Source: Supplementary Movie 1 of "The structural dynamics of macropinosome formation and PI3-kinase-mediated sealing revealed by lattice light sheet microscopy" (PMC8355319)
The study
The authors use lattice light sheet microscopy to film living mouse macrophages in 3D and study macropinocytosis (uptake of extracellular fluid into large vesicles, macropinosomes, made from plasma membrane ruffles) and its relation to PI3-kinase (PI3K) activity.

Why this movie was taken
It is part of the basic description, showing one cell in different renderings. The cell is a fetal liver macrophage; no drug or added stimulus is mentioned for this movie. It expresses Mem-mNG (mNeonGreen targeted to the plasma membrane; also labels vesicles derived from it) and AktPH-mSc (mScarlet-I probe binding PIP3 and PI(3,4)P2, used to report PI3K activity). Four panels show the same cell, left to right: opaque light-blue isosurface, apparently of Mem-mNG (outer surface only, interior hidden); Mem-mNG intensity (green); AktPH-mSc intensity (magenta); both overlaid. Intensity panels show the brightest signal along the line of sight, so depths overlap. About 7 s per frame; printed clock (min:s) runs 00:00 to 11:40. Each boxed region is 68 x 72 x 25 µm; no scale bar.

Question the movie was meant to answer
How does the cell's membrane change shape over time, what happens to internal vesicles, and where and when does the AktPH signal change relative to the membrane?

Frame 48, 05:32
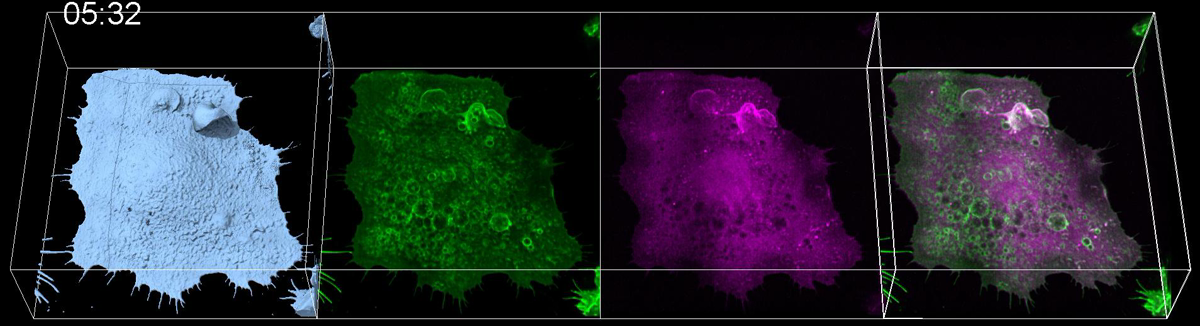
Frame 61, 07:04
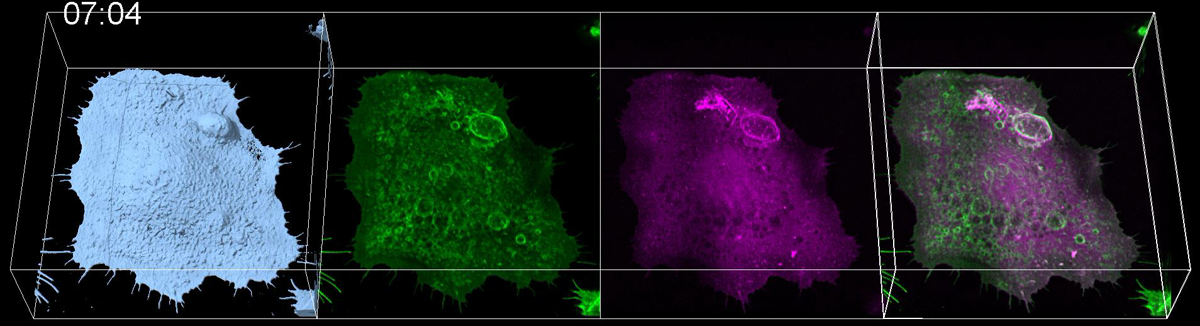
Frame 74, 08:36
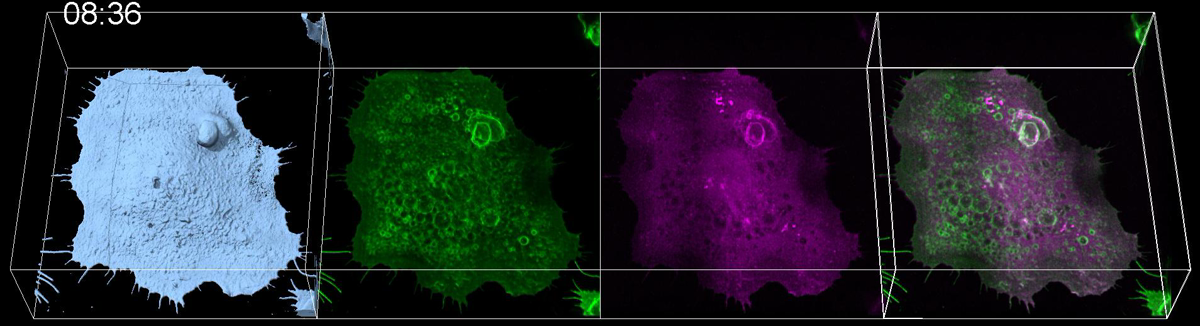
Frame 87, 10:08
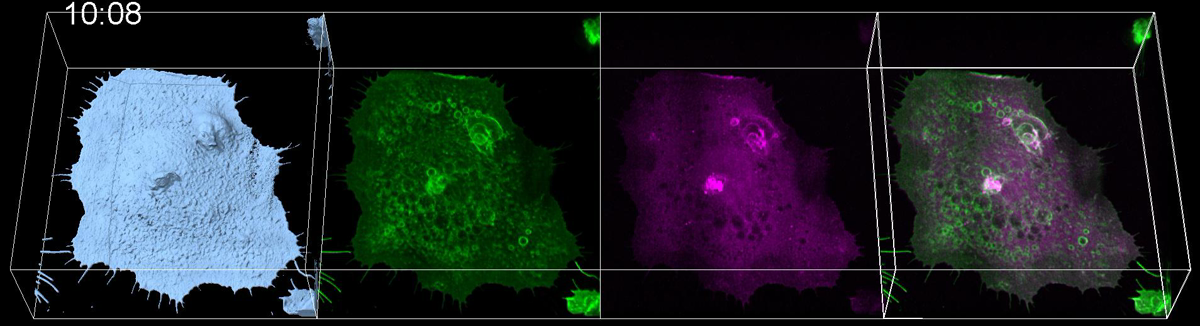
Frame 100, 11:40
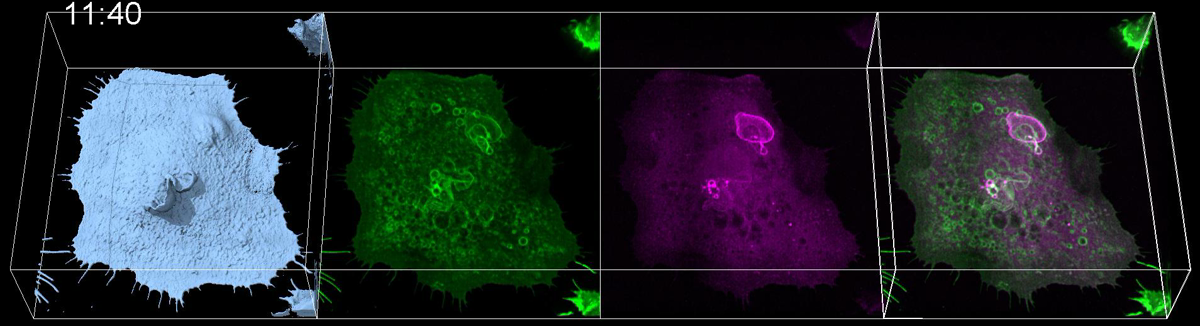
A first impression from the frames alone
A large macropinosome regains intense AktPH more than four minutes after apparent closure, while its touching neighbour does not. Seen: the outline is AktPH-bright at 06:36, mostly dim by 07:47, patchy at 10:08, and intense and continuous from about 11:12 to the end. Mem-mNG on the same outline does not rise, and overall cytosolic AktPH is falling, so neither membrane stacking nor probe brightness explains the rise. The smaller vesicle lying over it, from the 08:20 cup, does not light up. Established: AktPH reports PIP3 and PI(3,4)P2, and cup closure has its own lipid peak. Inference: PI3K lipid production restarts on a single internal vesicle, or the large compartment kept a narrow connection to the surface and only sealed or fused late. Either reading is notable. The first implies vesicle-by-vesicle signalling; the second implies a pocket several micrometres wide that stayed almost closed for minutes.

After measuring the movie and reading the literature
Late signal burst on one engulfed vesicle
In one macrophage, one large fluid-filled vesicle that seemed to close at the surface lit up all around with a PI3-kinase lipid reporter more than four minutes later, while the vesicle lying against it hardly changed; the authors label this as the usual after-closure signal, and whether the vesicle was really sealed in between was not tested.

What is untested comes first: no dye, neck-resolving slice series or inhibitor pulse is available, so neither the time of sealing nor the cause of the late signal can be settled. The case is one vesicle in one cell.

Macrophages drink by folding ruffles into large vesicles, macropinosomes. AktPH, a reporter of PI3-kinase lipids, marks the ruffle and flares briefly on the vesicle after it closes. The reader noticed a large vesicle that seemed to close at about 06:29, dimmed, and lit up over four minutes later.

That is seen. In the main movie, rim reporter fell from 1.87 times cytosol to about 1.3, then climbed to 2.17 near 11:20, while membrane marker and cytosol both declined. Supplementary Movie 5 is a closer view of the same vesicle. There the rim rises from about 1.9 to 4.6 times cytosol. Half-rise times around the rim have an SD of about 3 s but a full range of about 22 s. The vesicle lying against it goes only from 56 to 67 units. Two viewing angles show a closed outline, so an overlying fold is unlikely.

At the apparent closure in Movie 5 there was only a slight rise and then decay, and the late flare is nearly twice as high. So this may be the vesicle's only closure flare, arriving late. The main movie supports this less: its late peak is only 1.16 times the first and lower in raw value. A second fold and cup rose on the same dome meanwhile. I favour late completion of sealing (about 50%) over a restart on a sealed vesicle (about 28%), for which a closed ring in one plane of Fig. 3c speaks. Fusion with small neighbours remains possible (about 17%): buds are absorbed at that time, and the earliest single rim angle is on their side.

Independent repeats: none in two movies. In Movie 3, two vesicle tracks dim without relighting, one for nearly 4 min; Movie 9 cannot be followed.

The authors show the event. Fig. 1c points at it, and the Movie 5 caption lists scission at 03:24-03:31 and post-closure recruitment at 08:07. In what I read, the gap is not discussed, although Movie 3's captioned gap is about 12 s. The nearest other result is in neutrophils, where some phagosomes regain the same kind of reporter minutes after uptake, explained by incomplete sealing.

Verdict: real, already shown and labelled in the source. What remains is an unremarked long delay in a single vesicle.

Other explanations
1. Second round of PI3K lipid production on an already sealed vesicle, about 28%. For: closed ring in Fig. 3c, near rim-wide rise, neighbour barely changes, first phase nearly as high in the main movie. Against: no distinct first burst in Movie 5; no relighting in the two Movie 3 tracks.
2. Fusion with small AktPH-positive vesicles supplies or triggers it, about 17%. For: a small vesicle on the left flashes at Movie 5 frames 60-66, two small buds at the upper left share the bright membrane and are absorbed by frame 75, and the single earliest rim angle is on that side. Against: the small vesicle dims before the rise, other sides rise almost as early, and small membranes seem too small to coat the large rim.
3. Overlying fold, membrane stacking or display artefact, about 5%. Against: closed outline in two camera angles, Mem-mNG flat or falling, cytosol falling. The bump at main frames 70-78 probably is overlap from the second cup.

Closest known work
PMC8355319 (opened): the source; same vesicle and event, labelled post-closure recruitment. Left over: the delay, the dim interval and the contrast with the neighbour are not discussed.
PMC12444860 (opened by keyword), nearest other paper: about 12% of zebrafish neutrophil phagosomes lose and regain PH-Akt in pulses (examples at 3 min 37 s, 6 min and 13 min), attributed to unsealed phagosomes re-opening and re-closing, with dye entry shown in human neutrophils. Same: reporter, fade, whole-membrane return after minutes. Differs: phagosomes with prey, neutrophils, repeated pulses, PI3K gamma; here one pulse on one macrophage macropinosome and no re-opening seen.
PMC4310286 (opened by keyword): PIP3, then PI(3,4)P2, rise transiently around cup closure within about 3 min of M-CSF-driven formation; no late return in the passages read.
PMC2726762 (abstract only): Rab21 arrives after PIP3 falls on macropinosomes.

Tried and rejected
Bleaching or display drift: cytosol falls while the rim rises. Saturation: negligible. Repeated frames: none, frame differences 3.5-7.0. Membrane stacking: Mem-mNG flat or falling. Spread from the small vesicles: not shown, but not fully excluded, as one early angle lies on their side. Independent repeat: none in Movies 3 and 9, and Movie 9 cannot be followed. A first rim segmentation failed and was redone. Movie 3 measurement failed at frames 42-43 and was not made at frames 49-61; within the measured frames it does find an ordinary burst.
Against my reading: the late peak exceeds the first strongly in Movie 5 but only slightly in the main movie, where its raw value is lower.

